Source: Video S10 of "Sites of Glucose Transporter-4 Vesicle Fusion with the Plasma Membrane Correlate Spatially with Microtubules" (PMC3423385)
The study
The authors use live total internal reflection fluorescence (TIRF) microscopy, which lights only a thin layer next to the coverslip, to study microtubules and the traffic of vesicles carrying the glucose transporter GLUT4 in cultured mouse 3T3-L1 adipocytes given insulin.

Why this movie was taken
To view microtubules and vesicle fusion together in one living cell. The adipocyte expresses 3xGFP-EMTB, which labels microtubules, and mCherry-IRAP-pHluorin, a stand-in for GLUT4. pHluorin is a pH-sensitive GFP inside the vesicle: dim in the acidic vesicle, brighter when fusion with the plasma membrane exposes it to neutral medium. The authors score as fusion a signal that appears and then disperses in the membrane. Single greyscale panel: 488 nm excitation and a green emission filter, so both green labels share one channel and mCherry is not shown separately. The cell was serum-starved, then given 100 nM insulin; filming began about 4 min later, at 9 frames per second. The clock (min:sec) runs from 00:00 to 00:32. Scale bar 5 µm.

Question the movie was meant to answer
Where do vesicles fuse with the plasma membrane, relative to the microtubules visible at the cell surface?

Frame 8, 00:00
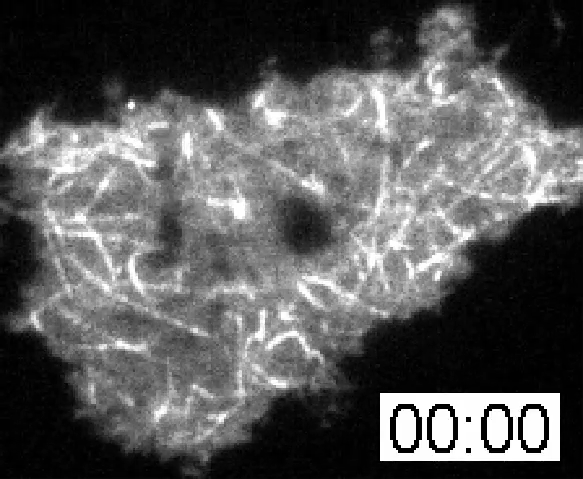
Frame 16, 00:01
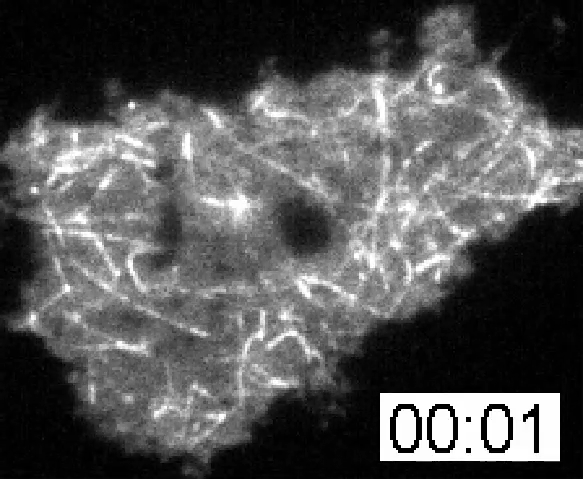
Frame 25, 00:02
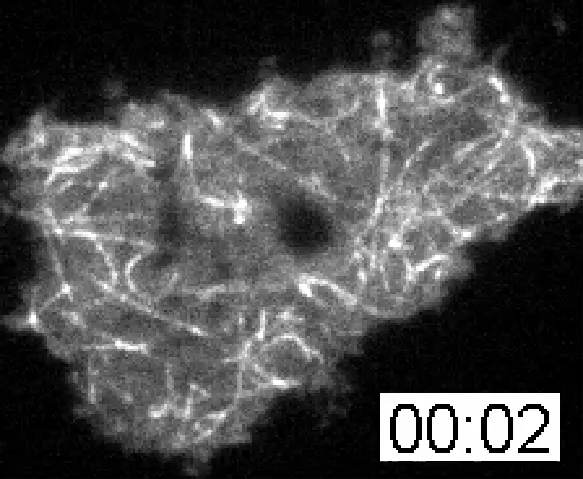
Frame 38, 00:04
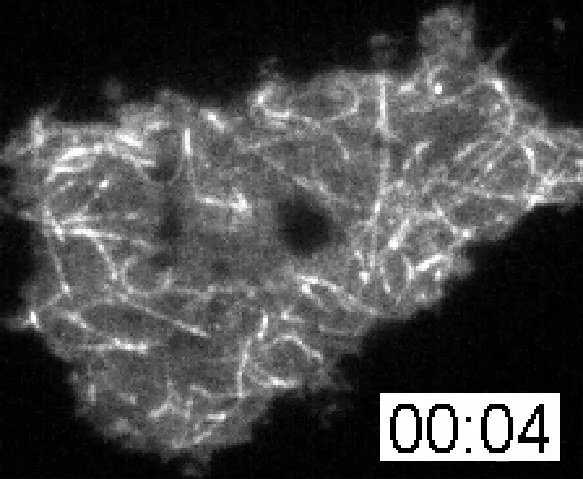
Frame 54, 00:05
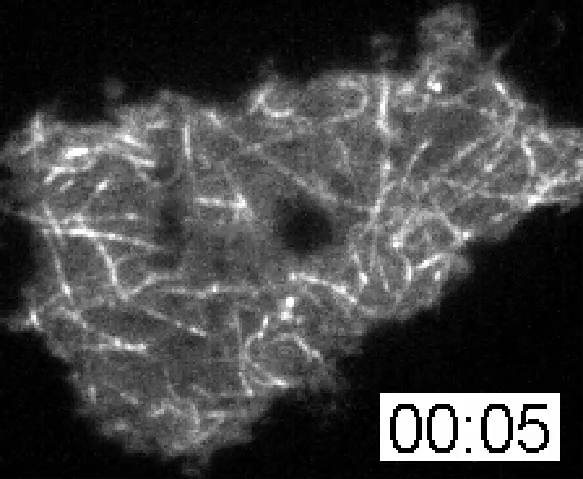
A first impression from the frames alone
Repeated vesicle fusion at one sub-micrometre site, in two bouts. Seen: five dispersing flares fall within about half a micrometre, three before about 00:06 and then, after about ten seconds without a clear flare, others at about 00:15-00:17 and 00:22. The summary found that random placement of the same fusions would rarely put more than two so close. Inference: a local tether or SNARE platform, or one microtubule feeding one spot. The bout-pause-bout timing could mean the site empties and is refilled, though a handful of events cannot establish a rhythm.

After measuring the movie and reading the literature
Several vesicles fuse at one tiny spot
In one insulin-treated fat cell, 5 of 32 reviewed fusion-like flares in half a minute fell within about 0.6 micrometre of one microtubule bend, more than most chance models predict, although stricter tests did not agree and the apparent two-bout rhythm fits random timing.

First, what is missing. Whether the flares are separate vesicles needs the mCherry channel, which is not shown; whether other cells do this cannot be tested, since no other movie shows pHluorin. The two-bout timing was tested and failed. The result is one site in one cell.

The movie shows an insulin-treated adipocyte in which microtubules and a GLUT4 stand-in glow in one channel. The first reader saw flares recur at one microtubule bend. They do. Compact spots appear there and spread: one already present in frame 1 that spreads about frames 12-18, then at 24-29, about 41-49, 143-146, 153-163 and 199-208. In the three clear cases (24-29, 153-163, 199-208) the centre dims while its ring brightens, as expected when membrane cargo diffuses from a fusion site. Five of the six lie within 0.23 µm of a common centre, all six within 0.39 µm. The other three are less secure: one saturated, one hard to separate from the microtubule, one dim with a remnant.

Is this more than chance? One detector was run over the whole cell, its 97 candidates shuffled, and those that looked like real flares kept: 32 after merging. Five of the 32 fell within 0.6 µm at the corner; no other place had three. The chance of such a cluster anywhere is 0.003 or less for uniform placement, 0.002-0.025 when placement follows microtubule brightness, and 0.03-0.12 with steeper weighting. Other measurements went against it: stricter unreviewed detectors gave 0.02-0.19 uniform and 0.14-0.56 weighted, and a simple step detector, which misses two corner flares, gave 0.12 or more. Away from the corner there was no convincing clustering. The excess is likely, not established.

Six random times produce a gap as long as the observed 11 s in 41% of trials, while fusion continued elsewhere. Depletion and refilling is not needed. Tethers, SNARE platforms and delivery along one microtubule are untested.

The paper measures distance from fusions to microtubules and finds them closer than random except at high microtubule density (Figure 6). Figure 5B appears to show this cell with one fusion marked at this corner. The parts read suggest microtubules may specify fusion sites but do not report repeated use of one.

Clustered secretion is known elsewhere. The nearest paper opened describes beta-cell insulin secretion in microtubule-tuned clusters; a queueing model already assumes limited GLUT4 fusion sites. What remains new is one adipocyte example: a lead for longer, two-colour recordings of many cells.

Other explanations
1. Chance clustering within the known preference for microtubules (about 35%). For: fusions lie near microtubules in the paper (Figure 6); weighting raises p to 0.002-0.025 and squared weighting to 0.03-0.12; stricter detectors give 0.14-0.56. Against: in the reviewed list no other site reaches three events.
2. One vesicle or compartment flickering by partial release (about 10% as the account of some flares; D likeliest). For: D is dim, starts faintly before its peak and leaves a remnant; mCherry is not shown. Against: in B, E and F the core falls while the surround brightens and then fades, so cargo left; F is 0.25 µm from E, near the resolution limit.
3. Microtubule overlap or bending into the evanescent field (under 5% for B, E, F; higher for C). For: the corner is a filament junction and the horizontal filament itself fades at about frames 125-135. Against: filament motion does not give a round spot that appears within 1-2 frames and spreads.
4. Drift, bleaching or display scaling: frame 1 is scaled differently and mean intensity falls about 31% from frame 21 to 281. Global, so it cannot create local late flares, but it makes the early bout hard to count.
5. Bout rhythm from depletion and refilling: not distinguishable from random timing (41%).

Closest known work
Nearest opened: PMC8635970 (matching passages). Clustered insulin secretion (3 or more events within 1.44 µm) in beta cells, compared with random simulation and tuned by microtubules, citing earlier hot-spot work. Same kind of phenomenon; differs in cell, cargo, scale and sample size. What is left as new is only the setting: one adipocyte site with IRAP cargo, reused within half a minute.
PMC3423385 (source, opened): fusions near microtubules; no repeat-site analysis.
PMC4302205 (Yuan 2015, fusion hotspots organized by the cytoskeleton in endocrine cells; tried, not in the open collection): known only from its title and from PMC8635970's description of KCl-stimulated INS-1 cells with less frequent events in clusters without microtubules. Probably the closest precedent.
PMC12405404 (opened at passages): model in which GLUT4 queues on microtubules for a limited number of fusion sites; no imaging of repeated use.
PMC3592853 (opened at one passage): GLUT4 clusters from fusion with retention, while IRAP always leaves the fusion site; fits the spread seen here, not repeat fusion.
PMC6605799 (abstract only): exocytosis at hotspots beside focal adhesions, with microtubules and RAB6.
PMC10250740 (abstract only): review of insulin secretion hot spots.

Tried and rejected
A simple bright-step detector missed corner flares C and D and could not see A, so its null result (p 0.12 or higher) is not decisive but is reported. Adding those three by eye gave p=0.0005 uniform but favoured the corner, so I replaced it with a dispersal detector over the whole cell and shuffled hand review. That list has limits: the corner is recognisable in the strips; the detector also gives a candidate at (234,222), frame 13, 0.63 µm from E, belonging to A and just outside the counted five; the merging rule joined neighbouring candidates elsewhere, including two side-by-side spots at (278,122) and (286,126) that look separate, so other sites may be undercounted by one. The loosest setting (246 events) put 14 at a looping microtubule near (114,274), above the corner, which I judged filament motion and rejected. The bout-pause rhythm was tested and rejected. General clustering away from the corner: pairs closer than 0.5 µm were 2 against 1.6 expected, closer than 1 µm 10 against 6.1 (p=0.08 uniform, 0.25 weighted), so none is shown.

